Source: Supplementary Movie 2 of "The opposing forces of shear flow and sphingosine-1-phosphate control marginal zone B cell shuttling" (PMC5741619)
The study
The authors purify marginal zone B cells from mouse spleens, let them settle in flow chambers coated with integrin ligands, and film how they behave under shear flow. They compare wild-type cells with cells lacking Arhgef6 (αPIX, a cytoskeleton regulator), the sphingosine-1-phosphate (S1P) receptor S1PR3, or both, with or without S1P.

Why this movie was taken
It shows the Arhgef6-/- cells without S1P, one of eight genotype and treatment conditions. The matching experiments used a coating of ICAM-1 (2.5 µg/ml) and a flow of 3 dyn/cm². Single panel, transmitted-light wide-field imaging with a ×10 objective; cells are round grey bodies. There is no fluorescent marker: the coloured dots and lines appear to be tracking overlays, the dot on the cell and the line its path so far, with colours only separating tracks. Flow assays were generally imaged for about 30 min, but this file's frame interval, scale and flow direction are not printed.

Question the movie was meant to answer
How do Arhgef6-/- marginal zone B cells move on ICAM-1 under shear flow, in speed, direction and path shape?

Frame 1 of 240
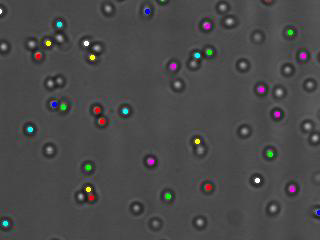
These are marginal zone B cells from an Arhgef6-/- mouse, resting on the integrin ligand ICAM-1. In the spleen, such cells sit where blood empties from open-ended vessels and washes past them, so they must grip the local matrix and cells while still shuttling into the follicle and back. Their integrin LFA-1 binds ICAM-1, linking it to actin; polymerising actin at the front and myosin contraction at the rear then turn grip into crawling. αPIX, the missing protein, activates Rac and Cdc42 and so helps shape that actin response. In other work, T cells and normal marginal zone B cells crawl against the flow on ICAM-1 (PMC10651737); the experiment asks whether these B cells still sense the drag and steer by it without αPIX, and with no S1P added to compete.

At this moment the cells are scattered singly or in twos to fours, nearly all compact and round with no obvious leading edge or tail, although ×10 imaging would miss thin lamellipodia. Most share a similar focus, consistent with having settled on the substrate, while a few fainter bodies lie at a different height or may be dead cells or debris. The marked cells have no paths yet, so adhesion strength, speed and direction cannot be judged from this frame.

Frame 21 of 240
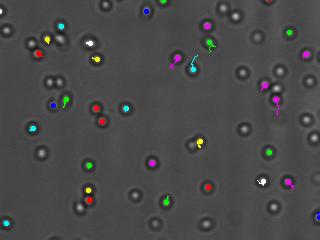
The Arhgef6-/- cells are gripping ICAM-1, and some crawl, but they do not move in a common direction. The cell low in the right-hand group advances about one cell diameter and joins two neighbours. Others head obliquely, turn or partly double back, while many marked cells barely shift. Passive drag should carry cells the same way, so these diverging, kinked paths point to active motility: probably LFA-1 coupled to actin, with fronts forming and collapsing locally. αPIX is therefore not essential for movement itself. Whether steering is impaired cannot yet be judged without flow direction or wild-type cells.

One unmarked cell, still attached midway through, is abruptly gone from the upper centre, most likely detached and carried off by flow. Nearby, the longest downward path begins with a fast step onto a touching neighbour's position, after which only one cell remains there. That step may be a tracking swap after the other detached, so it is weak evidence for rapid crawling.

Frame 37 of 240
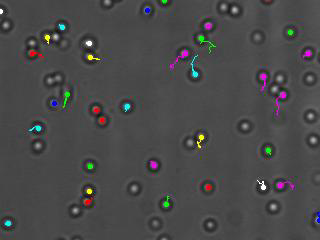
The Arhgef6-/- cells keep crawling as individuals, but more of them go up than down: of the cells that shift by about a third of a diameter or more, roughly three in four move upward. In the right-hand group, the outer marked cell moves up while the lower one slips obliquely past its neighbour. Farther down, two nearby cells head left and down, and at far left one moves right. Drag alone would not scatter them like this, so self-generated protrusion and contraction on LFA-1 remain the likely drivers; whether the upward excess is steering depends on the flow direction.

Crawling comes in bursts. The cell below the upper-middle trio's top member shifts about half a cell diameter in a few frames, then slows. Another, in the upper left, elongates before a similar step, probably a front extending before the rear lets go, although abrupt marker shifts may exaggerate these steps.

Many cells barely move but stay attached. One does not: the isolated unmarked cell to the left of the right-hand group, which had been slipping slowly downward, vanishes from one frame to the next right at the start of the interval, most likely carried off as its LFA-1 bonds failed. The doubtful fast mover continues downward only slowly: it does crawl, but its initial jump still looks like a tracking swap.

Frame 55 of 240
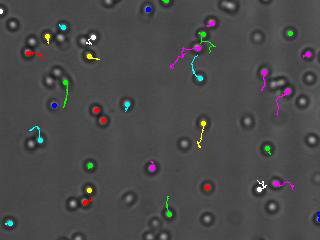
The Arhgef6-/- cells can now be seen holding a heading over a cell diameter, so without αPIX they can still keep a front for a while. The marked cell of the central pair pulls off its neighbour and climbs almost straight by about 1.3 diameters, and an unmarked cell at far right covers a similar distance up and leftward. The far-left cell turns sharply from rightward to downward and meets its neighbour, while the lower-centre cell speeds up downward late in the interval. Opposite headings at similar speeds again argue against drag, although upward movers still outnumber downward ones by about two to one; Rac activators other than αPIX probably sustain protrusion.

Contacts are fluid. In the right-hand group, two unmarked cells press together and pivot around each other, and in the upper-middle group a crawler turns right to touch its neighbour.

At upper left, a second cell resolves beside a nearby marked one; the two had started as a touching pair and then overlapped, so this cell was hidden rather than newly attached. A faint body close by becomes hard to see as an attached cell moves over it, so its fading is not a detachment. Many others stay put.

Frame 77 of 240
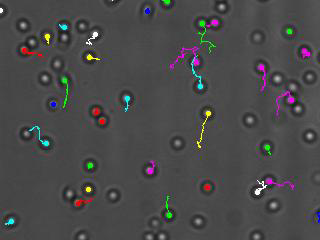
The Arhgef6-/- cells keep re-choosing their front instead of holding one direction. In the right-hand group, the lower marked cell had climbed obliquely; now it turns back downward beside its neighbour, while the two pivoting cells come apart. In the upper-middle group, the former right-going crawler turns sharply down by over a diameter as the cell above it climbs about a diameter and reaches the top cell. Probably a local actin front collapses and another forms elsewhere; contact might trigger some turns, but this is unproven.

Persistence varies too. The upward-moving cell of the former central pair holds its heading, whereas the lower-centre downward crawler stalls. Left of it, an unmarked, slightly elongated cell steps over a diameter leftward, mostly in a short burst, then almost rests.

The flow now shows its axis: in frame 61 something unattached, probably a cell, sweeps past as a straight vertical blur, so up and down are the two directions along the stream. Upward moves still exceed downward ones, though less clearly than before. Several groups at left loosen, so contacts remain reversible. Many cells stay put, and I see no clear detachment: adhesion holds without αPIX.

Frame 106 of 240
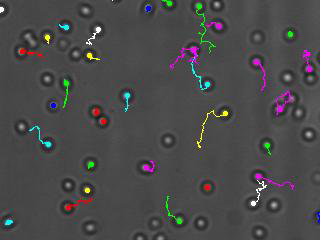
The Arhgef6-/- cells crawl on, but their grip can fail. Right of centre, a sharply outlined, almost stationary unmarked cell vanishes late in the interval without fading, most likely because its LFA-1 bonds gave way and flow removed it. At lower left, an unmarked cell that had moved leftward to a marked neighbour disappears three frames earlier; the neighbour stays round and no second body comes out from behind it, so this too is probably a loss. Both cells slip about a quarter diameter downward just before they go, as expected if flow pulls from the top of the field to the bottom. With few losses and no wild-type comparison, weaker adhesion cannot be inferred.

The attached cells keep steering themselves. The persistent upward climber of the former central pair turns sharply rightward, elongating midway, probably as a new front extends before the rear releases. The stalled lower-centre crawler restarts obliquely, and the lower marked cell of the right-hand group loops back almost to its start. Meanwhile, the upper-middle climber continues upward and leaves its neighbour. Travel therefore often yields little net displacement, and the upward excess, probably against the stream, is modest.

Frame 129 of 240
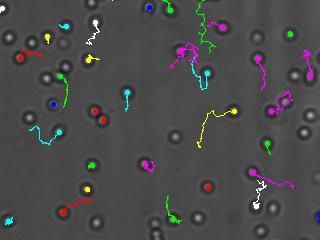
The Arhgef6-/- cells go on reversing without losing their grip. The cell that had crawled down from the upper-middle group, already past the bottom of a tight U-turn, climbs most of a diameter, fastest midway and then slowing. Its neighbour rises briefly, then arcs back leftward and down. The far-left crawler turns from downward to obliquely upward, and the lower-centre one backs up. Reversals within a few cell lengths suggest fronts that are easily replaced, probably by rival patches of Rac-driven actin; whether αPIX normally stabilises the front needs wild-type cells.

Contacts reshuffle too. The close pair at upper left separates as one member crawls leftward by over a diameter, while another unmarked cell descends to meet the left-hand climber.

The long-travelling climber at the top crawls out of view, so its disappearance is not detachment. By contrast, an unmarked lower-left cell slides downward by most of a diameter against a marked neighbour and then vanishes abruptly, probably torn off by flow; the slide again suggests drag toward the bottom of the field. Most other cells still hold.

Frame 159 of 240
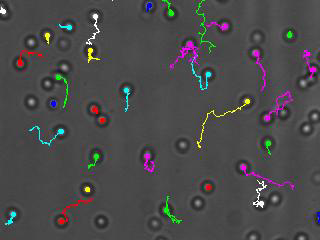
The Arhgef6-/- cells are waking up as well as redirecting: several that had barely moved now crawl, so their stillness was probably a pause with LFA-1 engaged rather than permanent arrest. The marked cell at the lower-left edge and the one above the lower-left pair each set off obliquely upward. An unmarked cell at left climbs steadily by over a diameter, and another at lower centre covers a similar distance. The former climber of the central pair holds its rightward heading for more than another diameter, so a front can persist without αPIX.

Fronts still relocate: the lower-centre crawler retraces its path upward, fastest late, while two left-hand cells turn downward. In the lower-right pair, the unmarked cell elongates, steps upward and rounds again, consistent with its front advancing before its rear releases.

The upward excess present since early in the film is clearer again, about two cells up for each one down. Drag cannot produce it, because cells about to detach slip the other way; the simplest reading is loose steering against the stream, as marginal zone B cells show on ICAM-1 in other work (PMC10651737). I see no clear detachment: an unmarked cell at left only passes behind a marked neighbour and reappears.

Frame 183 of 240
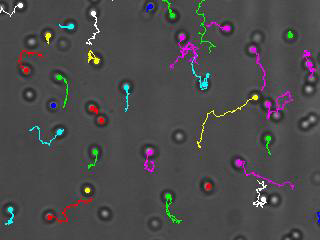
The Arhgef6-/- cells lose grip locally: at left, two unmarked neighbours of the former climber vanish within four frames of each other early in the interval. The first goes almost from rest; the second first slides around the marked cell by about half a diameter, still touching it, and then is gone. Flow most likely removed both, and one loosened cell may have disturbed the other, although they were on different sides of the marked cell. That cell stays, so LFA-1 adhesion varies from cell to cell.

Elsewhere crawling continues in bursts. The lower-centre cell climbs over one diameter, mostly early in the interval. Nearby, an unmarked cell climbs steadily to a marked one; they press into a single elongated shape, then only one round cell is resolved. One may lie over the other or have been lost; the picture cannot separate these.

Upward movers are strongly in the majority, nearly three for each downward one, so steering, probably upstream, is at its plainest here. It is not binding: the cell that had made the U-turn turns back down, another in the upper left drops late, and the top-left cell dips, then rises while heading right. Fronts thus remain easily replaced, and the long rightward traveller slows on nearing the right-hand group.

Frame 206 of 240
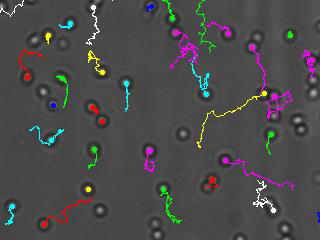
The Arhgef6-/- cells keep adhesion and crawling but scatter again, so the upward excess shrinks to little net drift. Several upper-left and upper-middle cells now crawl downward, the left-hand climber doubles back along its path, and an unmarked left cell moves about one diameter rightward to a marked neighbour. The traveller below the right-hand group covers more than a diameter leftward, while the long rightward traveller resumes and nears a group member that is itself climbing. Opposed headings again favour locally generated fronts over drag. Flow continues: unattached cells pass as vertical blurs in single frames, parallel to the up-down axis.

Contacts are dynamic too. At lower centre-right, the single shape resolves into two bodies, so the partner I could not resolve earlier was overlapped, not lost. One body stays exactly where the resting cell had been, while the other passes over it and pivots around it. The marker is now on the moving body, so it was probably swapped during the overlap and the resting cell has not woken. In the lower-right pair, the marked cell moves onto its neighbour and then downward in a late, fast step; only one elongated shape remains, so overlap or a tracking swap is possible. Two unmarked pairs also rotate while touching. I see no clear detachment.

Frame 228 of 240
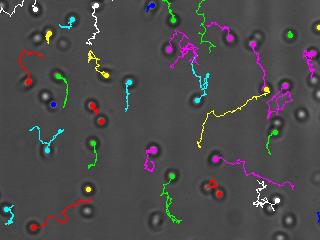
The Arhgef6-/- cells still crawl and regroup, but flow probably takes two more. The isolated unmarked cell at centre stays attached for most of the interval, edges left by half a diameter, then vanishes from one frame to the next, as expected if its last LFA-1 bonds failed together. Slightly earlier, the lower member of the unmarked pair at far right slips downward by about half a diameter and disappears; no second body re-emerges beside its partner, so loss is likelier than overlap.

Survivors still choose separate directions, and now as many move down as up. The lower-centre crawler climbs obliquely by about 1.5 diameters, while an upper-middle cell arcs downward about as far. At lower left, two cells move leftward. Local fronts still explain this better than drag.

Contacts are temporary. At right, the long rightward traveller nearly stops while the cell it approached climbs away. At lower centre-right, the moving cell, now carrying the marker, continues around its resting partner and swings out below. The lower-right pair appears to resolve into two bodies again, favouring overlap rather than loss of one in the previous interval.

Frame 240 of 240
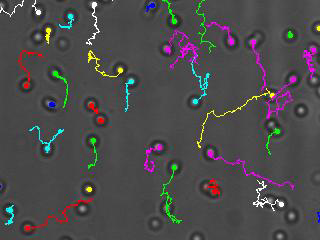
The Arhgef6-/- cells end the film still adherent and still choosing their own directions. The upper-left crawler starts out elongated, then travels over one diameter rightward, rounds up and curves upward to its neighbour, consistent with a front extending before the rear releases. The lower-centre crawler climbs while the cell at its right continues leftward and slightly up. At lower left, two cells edge leftward. The long rightward traveller makes a short downward shift and rests.

Contacts still break and form. An elongated unmarked body at lower centre splits into two cells, one crawling up and rightward, so close contact can hide a cell. The left-hand pair merges into one resolved shape, where overlap is likelier than loss. I see no clear detachment.

Overall, without αPIX these cells grip, polarise and crawl in bursts along winding, often reversing paths, with nearly twice as many upward as downward moves. Because loosened cells slip downward and unattached ones pass along the same axis, upward is probably upstream, so steering by flow survives, loosely. Absolute speed cannot be given without the frame interval and scale.

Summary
Marginal zone B cells hold ICAM-1 through the integrin LFA-1, which links to actin. Protrusion at the front and contraction at the rear can turn that grip into crawling while flow pulls on the cell. At frame 1 these Arhgef6-/- cells are round and scattered. By frames 21-37 many crawl in bursts, on mixed headings but already with more upward than downward moves. From frames 55 to 129 some hold a direction for more than a diameter, while others loop or make U-turns. This suggests that fronts form and are replaced locally, probably through Rac activators other than αPIX. By frame 159 several formerly still cells crawl. The upward excess is strongest at frames 159-183 and fades by frames 206-228. About nine cells vanish abruptly (frames 1-37, 77-129, 159-183, 206-228), most likely detached by flow, but most hold on to frame 240. A few faint bodies never shift and are probably dead cells or debris.

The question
Path shape is clearest: tracks are winding, with turns, loops and retracing (frames 77, 129, 206, 240). Three marked cells nevertheless end roughly 6.5 to 8.5 diameters from their starts, one rightward and two leftward.

Direction: unattached cells pass as vertical blurs (frames 61, 108, 192), so flow runs up-down, and most cells slip downward just before they are lost, so upward is probably upstream. Moves of a third of a diameter or more go up 192 times and down 110. The wild-type movie gives a similar excess (175 to 78), and Arhgef6-/- cells with S1P give none (133 to 140). Upstream steering therefore survives loss of αPIX and is lost here with S1P.

Speed is only relative, because scale and frame interval are missing. If these match between files, marked Arhgef6-/- cells travel about a quarter more path per frame than wild-type ones and end farther from their starts (about 2 against 1.3 diameters). This agrees with the movie's own description, faster than wild type up the flow, but the ranges overlap with one movie each. Cells that travel do so at about the same speed in both; a larger share travels here.

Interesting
First, most of the cells that vanish slip downward in their last frames, by a quarter to most of a diameter, while none slips upward. Attached cells favour the opposite way. Failing grip may thus show as a short downstream slide before release. I am fairly confident of the slide, less of the mechanism. Faster imaging with an LFA-1 activity reporter would test it.

Second, stillness is often reversible: several marked cells travel only after frame 129. Cells may switch between firm LFA-1 arrest and crawling, and the larger travelling share here suggests that αPIX might favour arrest. I am fairly sure of the switch, unsure of αPIX's role. Dwell times in replicate wild-type and Arhgef6-/- movies would test this. One apparent case, the marked cell at lower centre-right, does not count: its body stays in place while a newcomer passes over it and probably takes the marker (frames 173-240).

Third, two neighbours vanish within four frames while the marked cell between them stays (frames 159-183). One loosened cell may dislodge another, or the timing may be chance. My confidence in the linkage is low. Faster imaging and loss rates at different cell densities and shear stresses would separate these.

